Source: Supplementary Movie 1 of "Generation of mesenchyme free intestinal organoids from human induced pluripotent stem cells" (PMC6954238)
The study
The authors differentiate human iPSCs into intestinal organoids grown in 3D Matrigel droplets, and test whether these can be used to study CFTR, the chloride channel affected in cystic fibrosis, comparing control, CFTR-mutant (ΔF508) and gene-corrected lines.

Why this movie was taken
It is the forskolin-treated control in a set of six; the others are its DMSO control and the two patient-derived lines with either treatment. Forskolin raises cAMP, which activates CFTR. BU1CG is a normal-donor iPSC line with eGFP knocked in at CDX2, an intestinal transcription factor gene, so CDX2-expressing cells are green; the movie's channel is not stated, but the green is probably this reporter. Organoids were about day 29-31 of differentiation; the assay used 5 µM forskolin. Single panel, Keyence fluorescence microscope, described as a 19-hour time lapse imaged every 2.5 min (the file may hold fewer frames). Printed clock is elapsed h:min:s. Scale bar 250 µm.

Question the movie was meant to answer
Do the control organoids change over the hours after forskolin, and if so, how and when?

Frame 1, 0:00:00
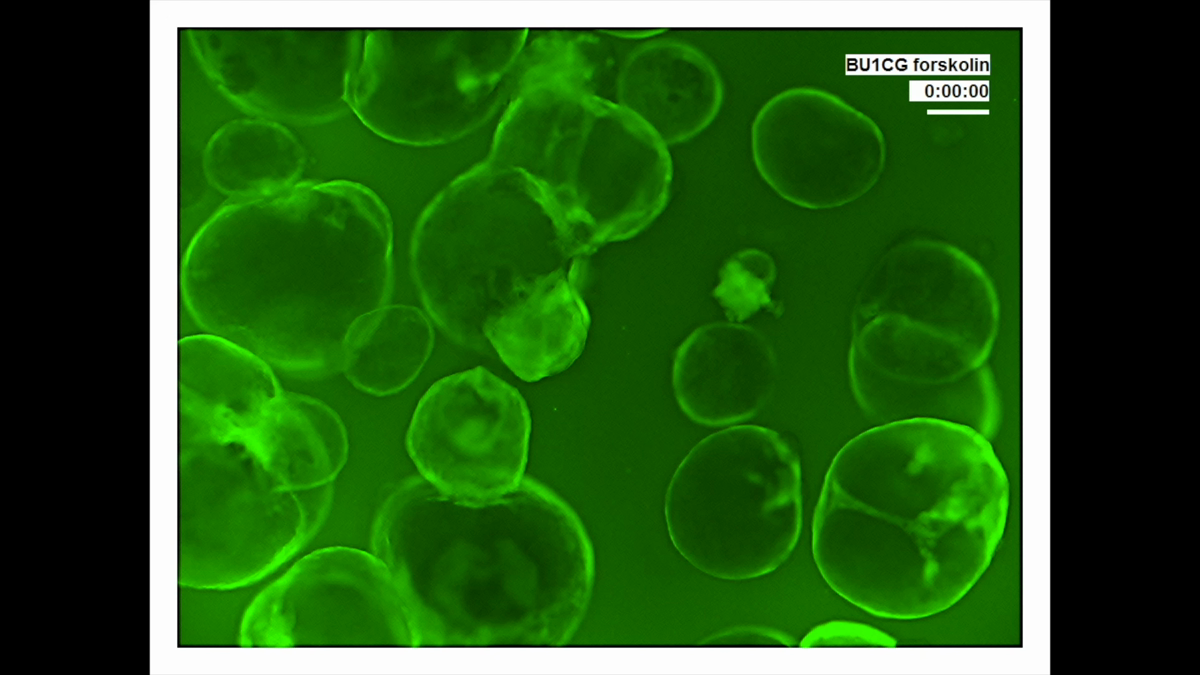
Each organoid is a closed sac of CDX2-expressing intestinal epithelium, probably one cell layer thick over much of its wall, embedded in Matrigel. In such epithelia the apical membrane usually faces the lumen and tight junctions seal the cells together. Forskolin switches on adenylyl cyclase, cAMP rises, and PKA phosphorylates CFTR, opening it so that chloride, loaded into the cells basolaterally by NKCC1, leaves into the lumen. Sodium follows between the cells and water follows the salt. Because the fluid is trapped, secretion should inflate the sac, making organoid size a readout of CFTR function. This donor line has normal CFTR, so it shows what an intact pathway can do.

At clock zero most organoids are already hollow, rounded cysts roughly 300 to 850 µm across, with the probable CDX2-eGFP signal concentrated in a thin rim around a dim lumen. They therefore held fluid before the recording began, probably from basal secretion, and any response will be added to that. Others are less simple: some contain internal folds or septum-like strands, and a few are compact, bright and crumpled, perhaps thicker or partly collapsed epithelium with slack to unfold. Several overlap at different depths, so touching outlines need not mean shared lumens. One frame cannot reveal whether secretion has started.

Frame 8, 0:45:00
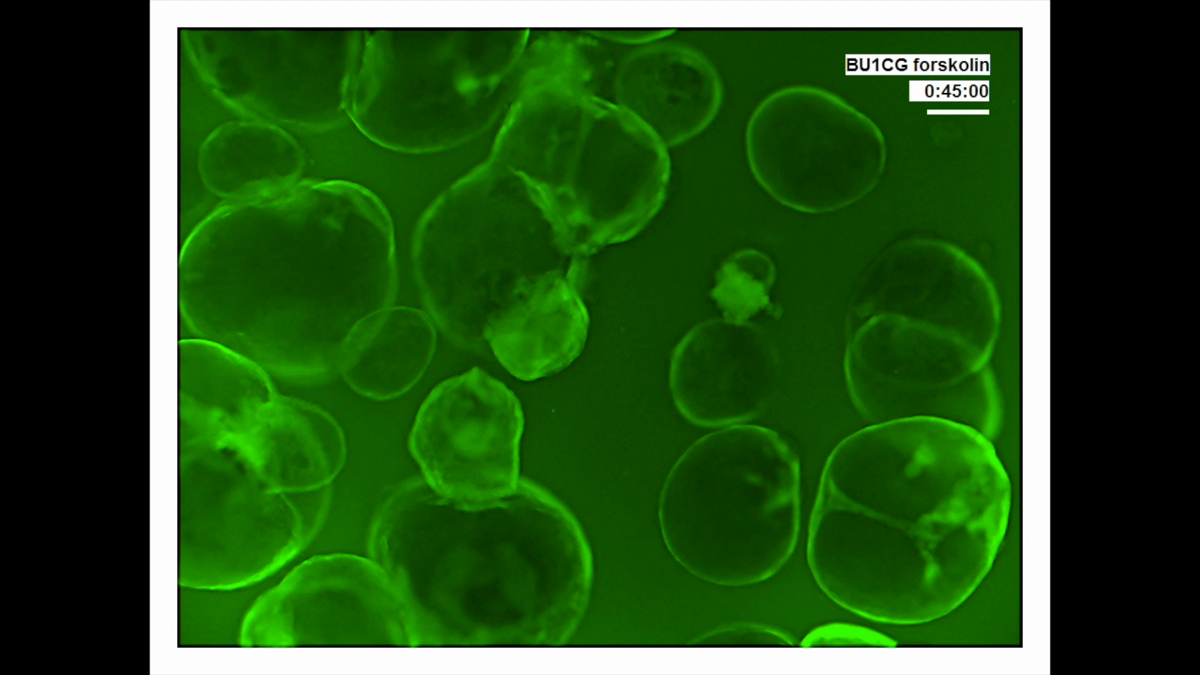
The thin-walled cysts have begun to swell, as expected if chloride, and water behind it, is being driven into sealed lumens. The isolated cyst in the clearest gap and the oval one beside the strand-containing organoid each widen by about 4-5%, the strand-containing cyst by slightly less. For the isolated cyst that is about 9% in outline area, or near 14% in volume if it enlarges equally in depth. Their rims move outward on several sides, which drift alone would not produce. More than half of the gain comes within the first 25 minutes, so filling is fastest at once and already slowing. The CDX2-expressing wall is probably being stretched, since 45 minutes is too short for cell division to explain this.

The response is uneven. The compact organoid perched on a larger cyst becomes about 10% narrower and more angular, with one flank indented, so it is not visibly inflating; leakage, contraction or pressure from neighbours are possible reasons. The folded central cluster barely changes. Forskolin cannot yet be given the credit: vehicle-treated organoids of the same line also widen by about 2-5% in their first 45 minutes, so basal secretion or a change of medium could contribute.

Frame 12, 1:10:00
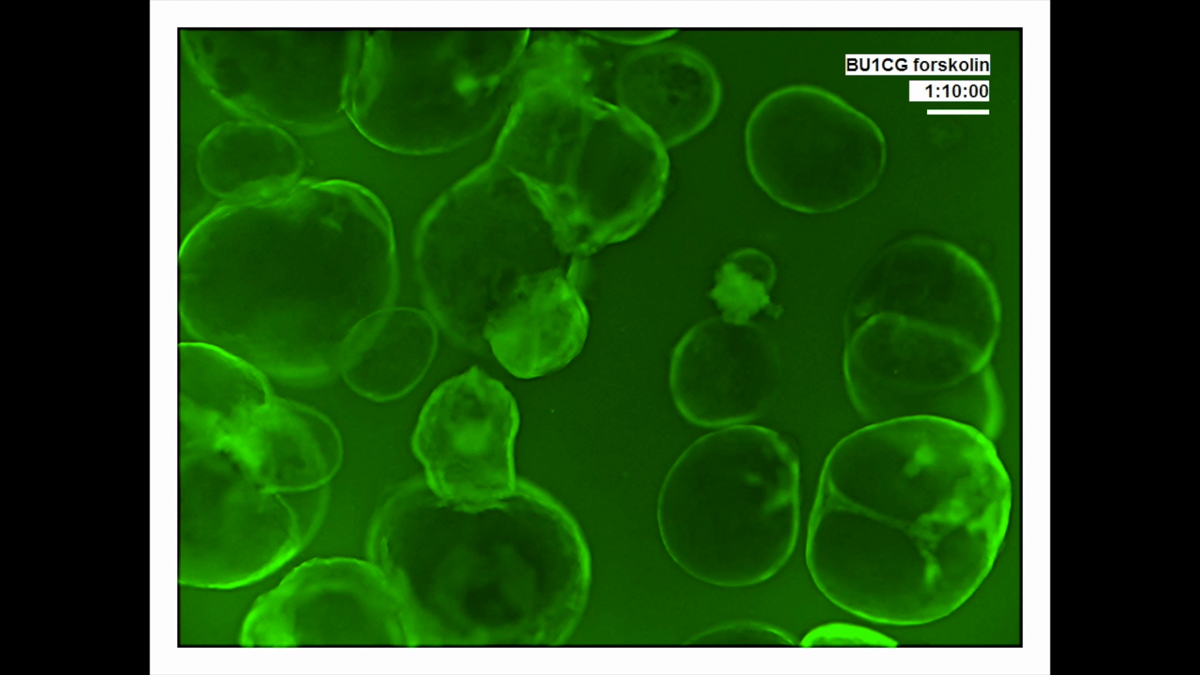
The response is splitting: smooth cysts are still gaining fluid, but more slowly, while the compact organoid perched on a larger cyst loses volume. The isolated cyst, the oval cyst and its strand-containing neighbour each widen by only about 1%, roughly half the hourly pace of the first 45 minutes. Secretion may be meeting more resistance as the wall tightens and lumen pressure rises, or the first burst of chloride transport may be easing; size alone cannot separate these.

The compact organoid narrows by roughly 8-10%, steadily, and both flanks draw in to form a waist. These flanks face open gel, which weakens the idea that neighbours are squeezing it. The inward buckling suggests falling internal pressure, probably from a leak through the epithelium, though wall contraction could contribute. The lower-left cluster also retracts slightly, and the rim of the organoid below it becomes more rippled, hinting at slack. No rupture is visible.

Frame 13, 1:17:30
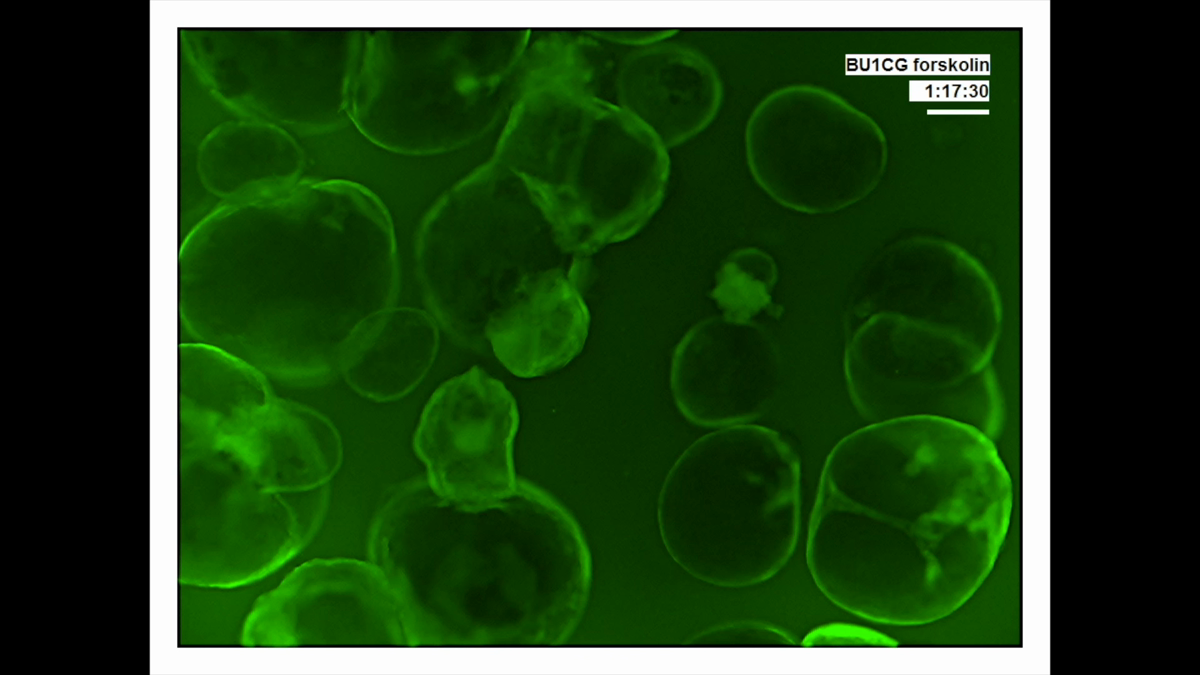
The split response simply carries on over these seven and a half minutes, with no new burst of swelling, rupture or collapse. The isolated cyst, the oval cyst and the strand-containing cyst keep smooth, taut outlines and widen by about 0.2-0.4%, which is the pace of the previous interval. Secretion into these sealed lumens has therefore not paused; it still slightly exceeds leak.

The compact organoid keeps its waist and pointed tip and narrows by another 2.5-3%, again its earlier pace, so its deflation is not easing. The upper and free-side lobes of the lower-left cluster also pull back a few micrometres, and the rippled organoid below it has not smoothed out, so neither is visibly refilling. The gel between the organoids dims along with the epithelium, so the darker picture should not be read as loss of CDX2 expression.

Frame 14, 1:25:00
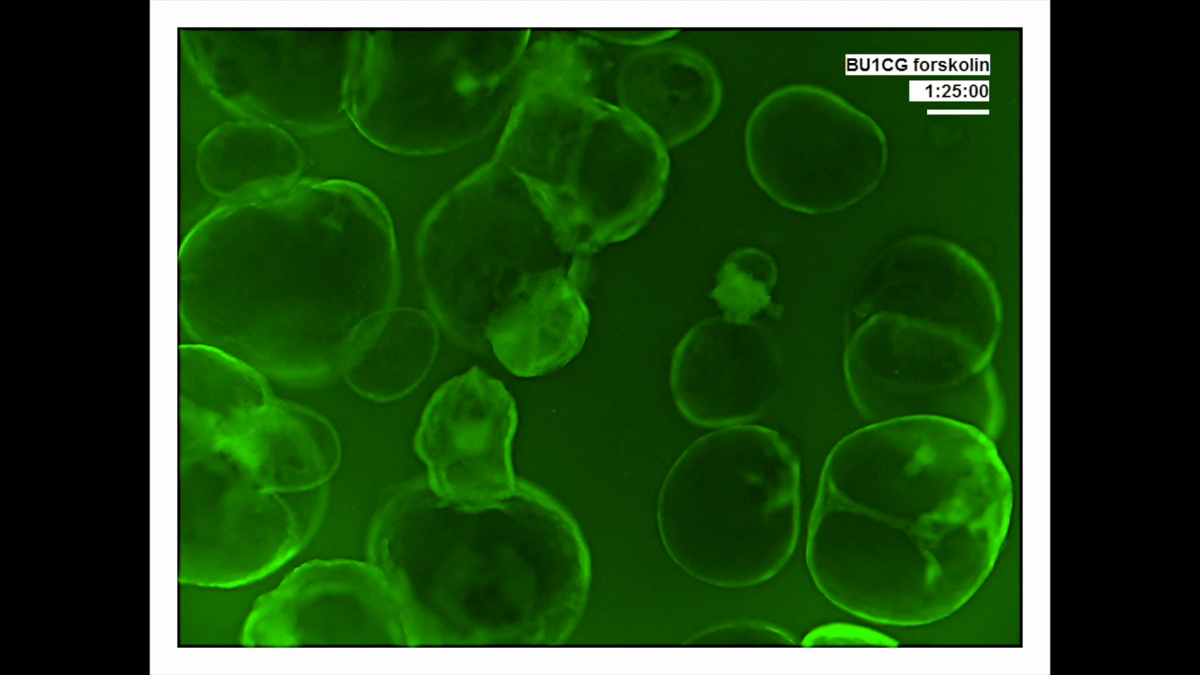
The split response advances at the same slow pace: smooth cysts still fill a little while the slack organoids lose a little more. The isolated, oval and strand-containing cysts widen by about 0.1-0.3%, small but continuing the steady rise of the preceding frames, so secretion still runs ahead of leak rather than having come into balance with it.

The compact organoid draws in by about another 2.5%, keeping its waist and pointed tip. The upper and free-side lobes of the lower-left cluster pull back by about 4 µm, while the cluster's lower rim barely moves, so whole-cluster drift is unlikely. These shifts continue the earlier direction, consistent with slow leak or wall contraction. The rippled organoid below remains slack. Gel and epithelium brighten together again, supporting the view that the earlier dimming was not loss of CDX2 expression.

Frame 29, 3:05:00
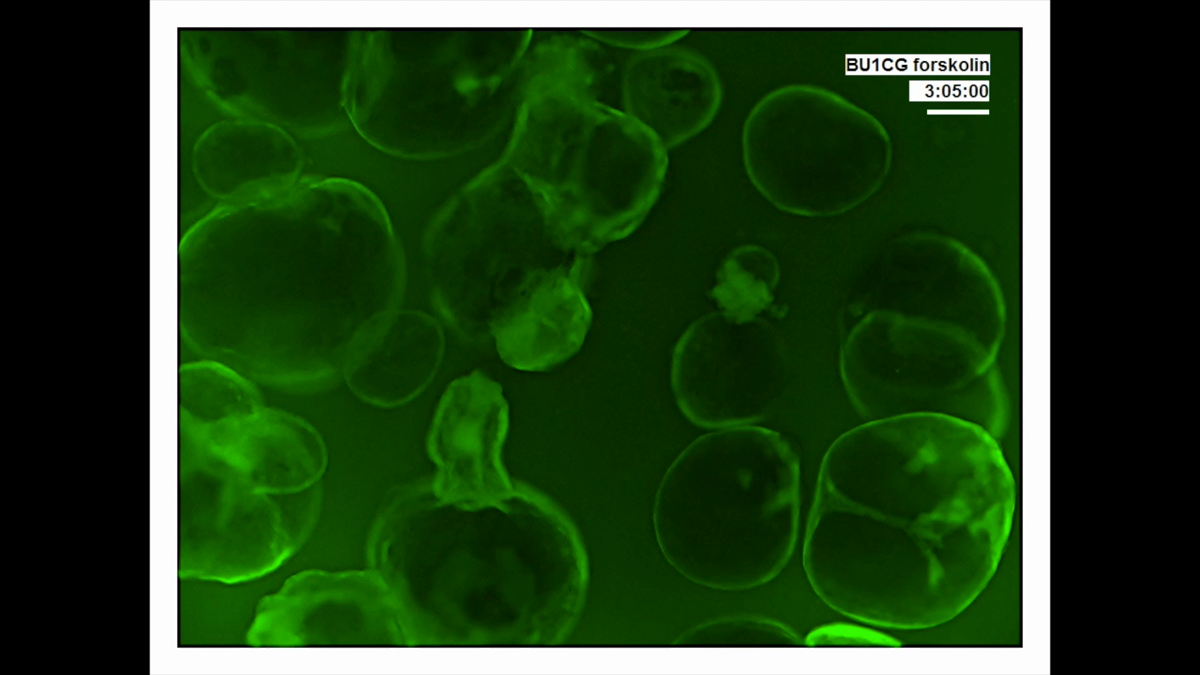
The organoids split further over these 100 minutes: smooth cysts keep filling, while the folded ones deflate. The isolated cyst widens by about 5% and grows by about 3% in the other direction, roughly 13% in volume if its depth follows. The strand-containing cyst expands about 3% both ways, and the oval cyst about 2-3%. Filling still outpaces leak, at a little over 2.5% in diameter per hour, less than half the pace of the first 45 minutes.

The compact organoid narrows gradually by about 25% while nearly keeping its length, so its walls fold inward along the flanks. The lower-left cluster now draws in on every visible side: its upper and free-side lobes retract by about 70 µm and its lower rim by about 15 µm. The rippled organoid sinks and crumples more, and the central cluster, previously almost unchanged, also draws in. Gradual loss without visible rupture suggests fluid escaping through a leaky epithelium, perhaps aided by contraction. In pancreatic organoids, a leaky epithelium likewise limits how far forskolin can raise lumen pressure (PMC12807866). Normal CFTR may thus be insufficient to inflate organoids that cannot retain fluid. The whole field dims, so reporter loss cannot be inferred.

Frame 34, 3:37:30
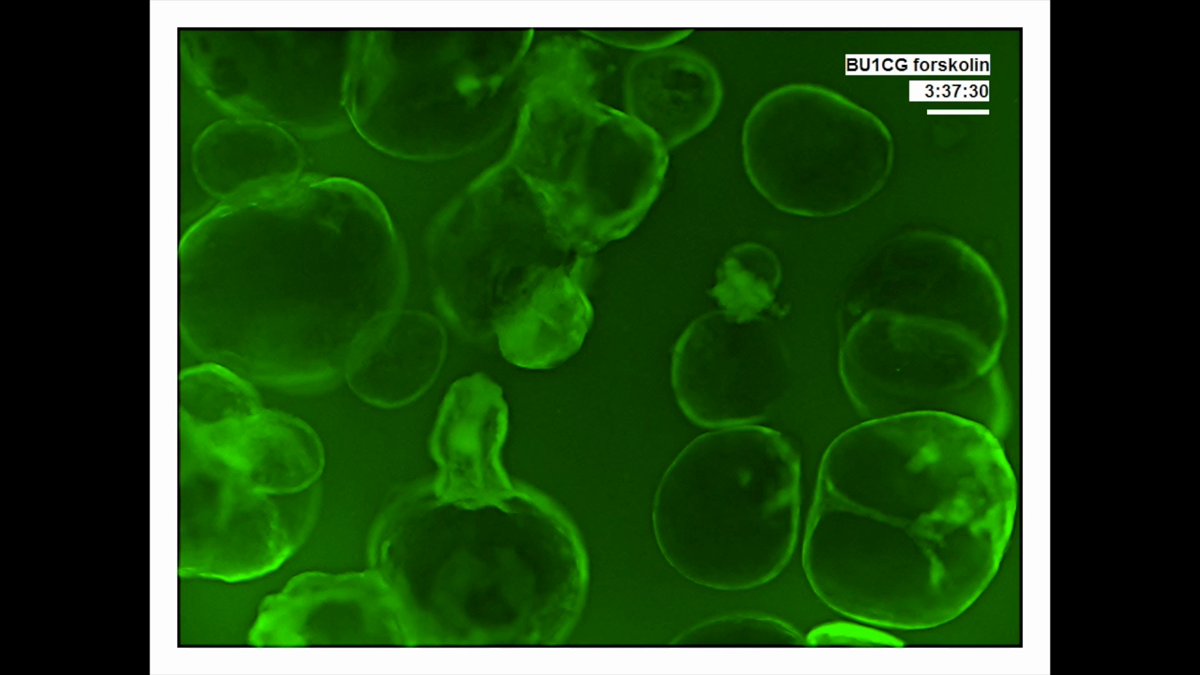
The two behaviours continue at roughly their earlier pace: sealed, smooth cysts keep filling slowly while folded organoids lose volume. The isolated cyst widens by about 1-2%, and the oval and strand-containing cysts by about 1%. The upper cyst of the overlapping pair beside them also pushes its free rim outward slightly. Each shift is small, but rims moving outward on opposite sides of the field argue against drift. Ion and water secretion into these lumens therefore probably still slightly exceeds leak.

The compact organoid narrows by another 5-6%, and its tip sinks slightly further, so it is beginning to shorten as well as buckle. The lower-left cluster's lower rim keeps drawing in along with its upper and free-side lobes, and the bright lobe of the central cluster shrinks slightly. This gradual loss still suits slow leakage, perhaps with wall contraction, better than sudden rupture. Gel and epithelium brighten together, so CDX2 reporter output cannot be judged.

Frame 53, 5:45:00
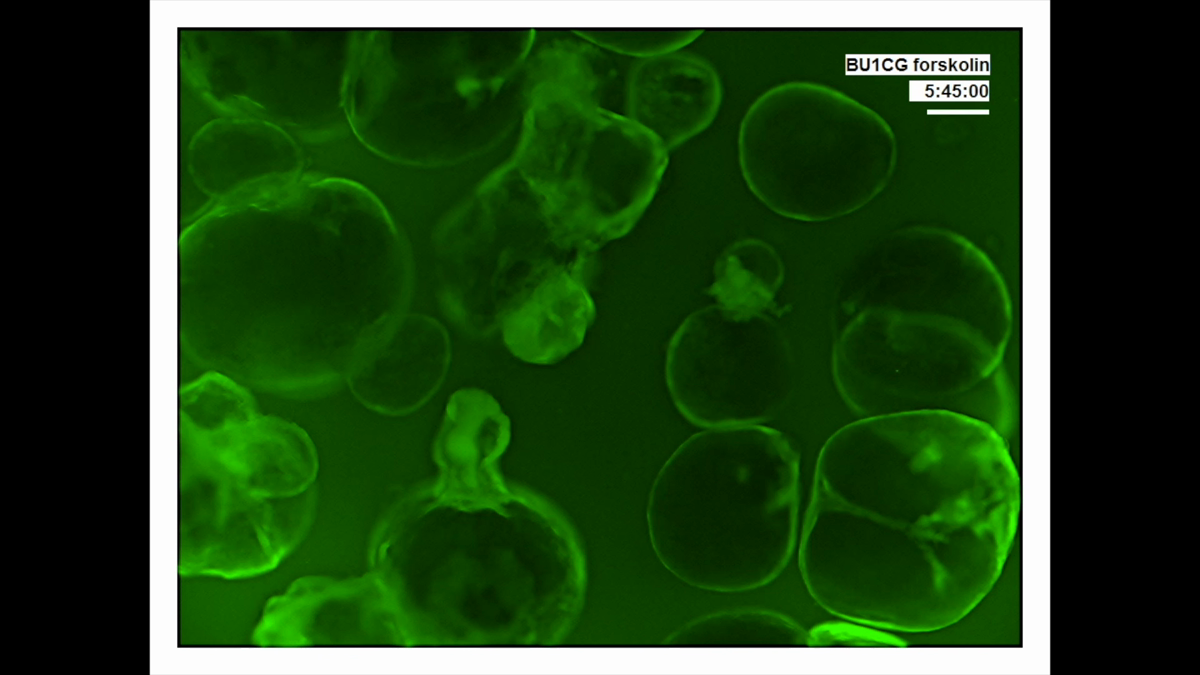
The smooth cysts still gain more fluid than they lose more than five hours after the movie began, while the folded organoids continue to deflate. The isolated cyst grows by about 5% in both directions, roughly 16% in volume if its depth follows. The oval and strand-containing cysts gain about 3%. The large cyst beyond the lower-left cluster also expands, and the small thin cyst against it swells by about 3% while shifting outward, probably pushed. Swelling remains slower than in the first 45 minutes but shows no plateau, so this is sustained filling rather than a brief burst. Steady basal secretion would look the same as lasting forskolin action here: vehicle-treated organoids of this line fill at least as fast over these hours.

The compact organoid now shortens by about 10% and narrows by about as much, more slowly than before. Its tip sinks into a rounded head above a persistent neck, with a dark pocket along one flank that may be residual lumen or a fold. The central cluster, rippled organoid and lower-left cluster's upper and free-side lobes retract further. This gradual collapse still fits leakage, with wall contraction possible.

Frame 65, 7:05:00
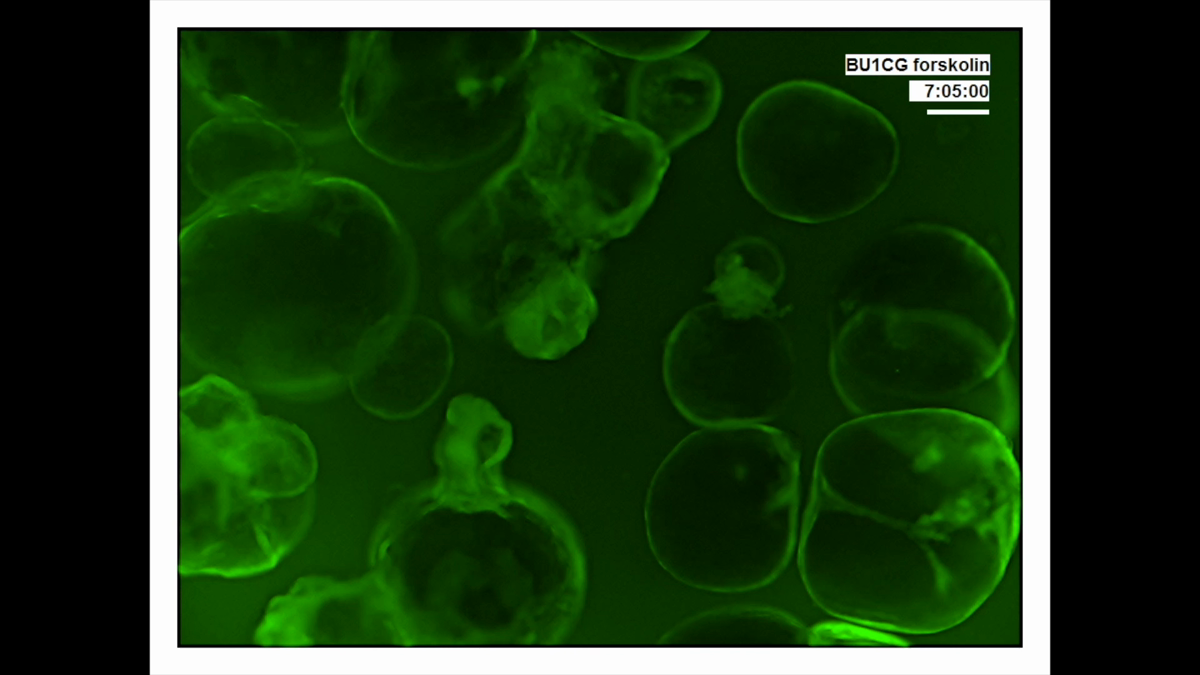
Fluid keeps collecting in the smooth cysts at close to the pace of the previous two hours, with no plateau by seven hours. The isolated cyst gains about 2-3% in both directions, roughly 8% in volume if its depth follows. The oval cyst and the strand-containing organoid gain about 2%, and the cyst above the oval one about 3%. The free rims of the overlapping pair also push outward, while the small thin cyst swells about 2% and is displaced further as its large neighbour expands. Sustained growth probably requires cells to keep reloading chloride basolaterally while their junctions hold. It need not mean that forskolin is still acting, since vehicle-treated organoids of this line also keep enlarging.

The compact organoid shortens by about another 5%. A thin wall now outlines the dark pocket on its flank more clearly and bows slightly outward, making a small residual lumen more likely than a simple fold. Deflation may thus be local, with one compartment still holding fluid. The lower-left cluster barely changes, so its collapse is slowing. The central cluster divides: its bright lobe still draws upward, but the free wall of its hollow chamber stops retracting and edges outward by about 8 µm, perhaps the first sign of refilling.

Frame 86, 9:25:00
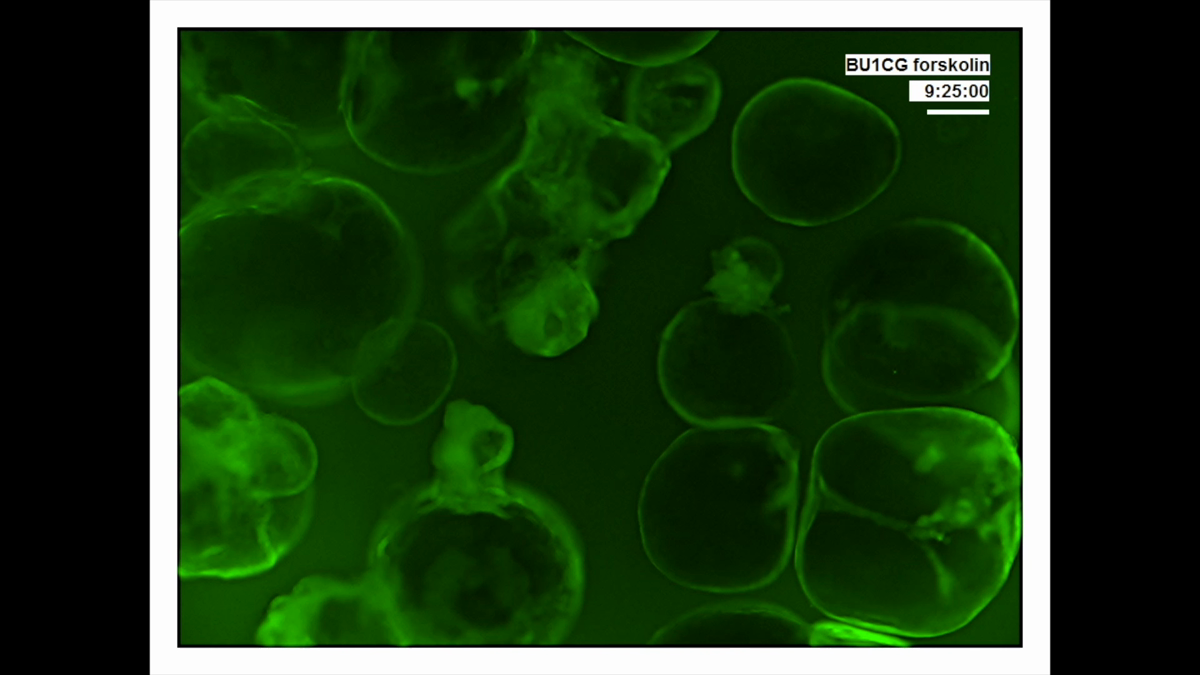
The smooth cysts keep accumulating fluid past nine hours with no sign of a plateau. The isolated cyst grows steadily by about 5% in width and 4% in height, roughly 13% in volume if its depth follows, or a little under 2% in diameter per hour, slightly slower than before. Secretion must still exceed leak, so its epithelium is probably still sealed and reloading chloride. Over this many hours, cell growth or division might also help the wall enlarge.

Neighbours now shape the swelling. The oval cyst widens by about 4%, almost entirely into open gel, while its flattened flank against the strand-containing organoid barely moves. The latter, crowded on several sides, gains 2-3%. A round cyst tucked behind the central cluster has its roof flattened by an expanding cyst above it. Size may therefore underreport secretion in crowded organoids.

The folded organoids begin to diverge from simple collapse. From about eight hours the lower-left cluster's free-side lobe turns outward, and the central cluster's hollow chamber advances by about 10 µm, so some compartments are probably retaining fluid again. The central cluster's wall facing the large neighbour still folds inward and its bright lobe still shrinks. The compact organoid's head sinks by another 5% or so and becomes blunter, but its flank pocket persists, supporting a retained lumen. The thick-walled cyst beneath it does not swell.

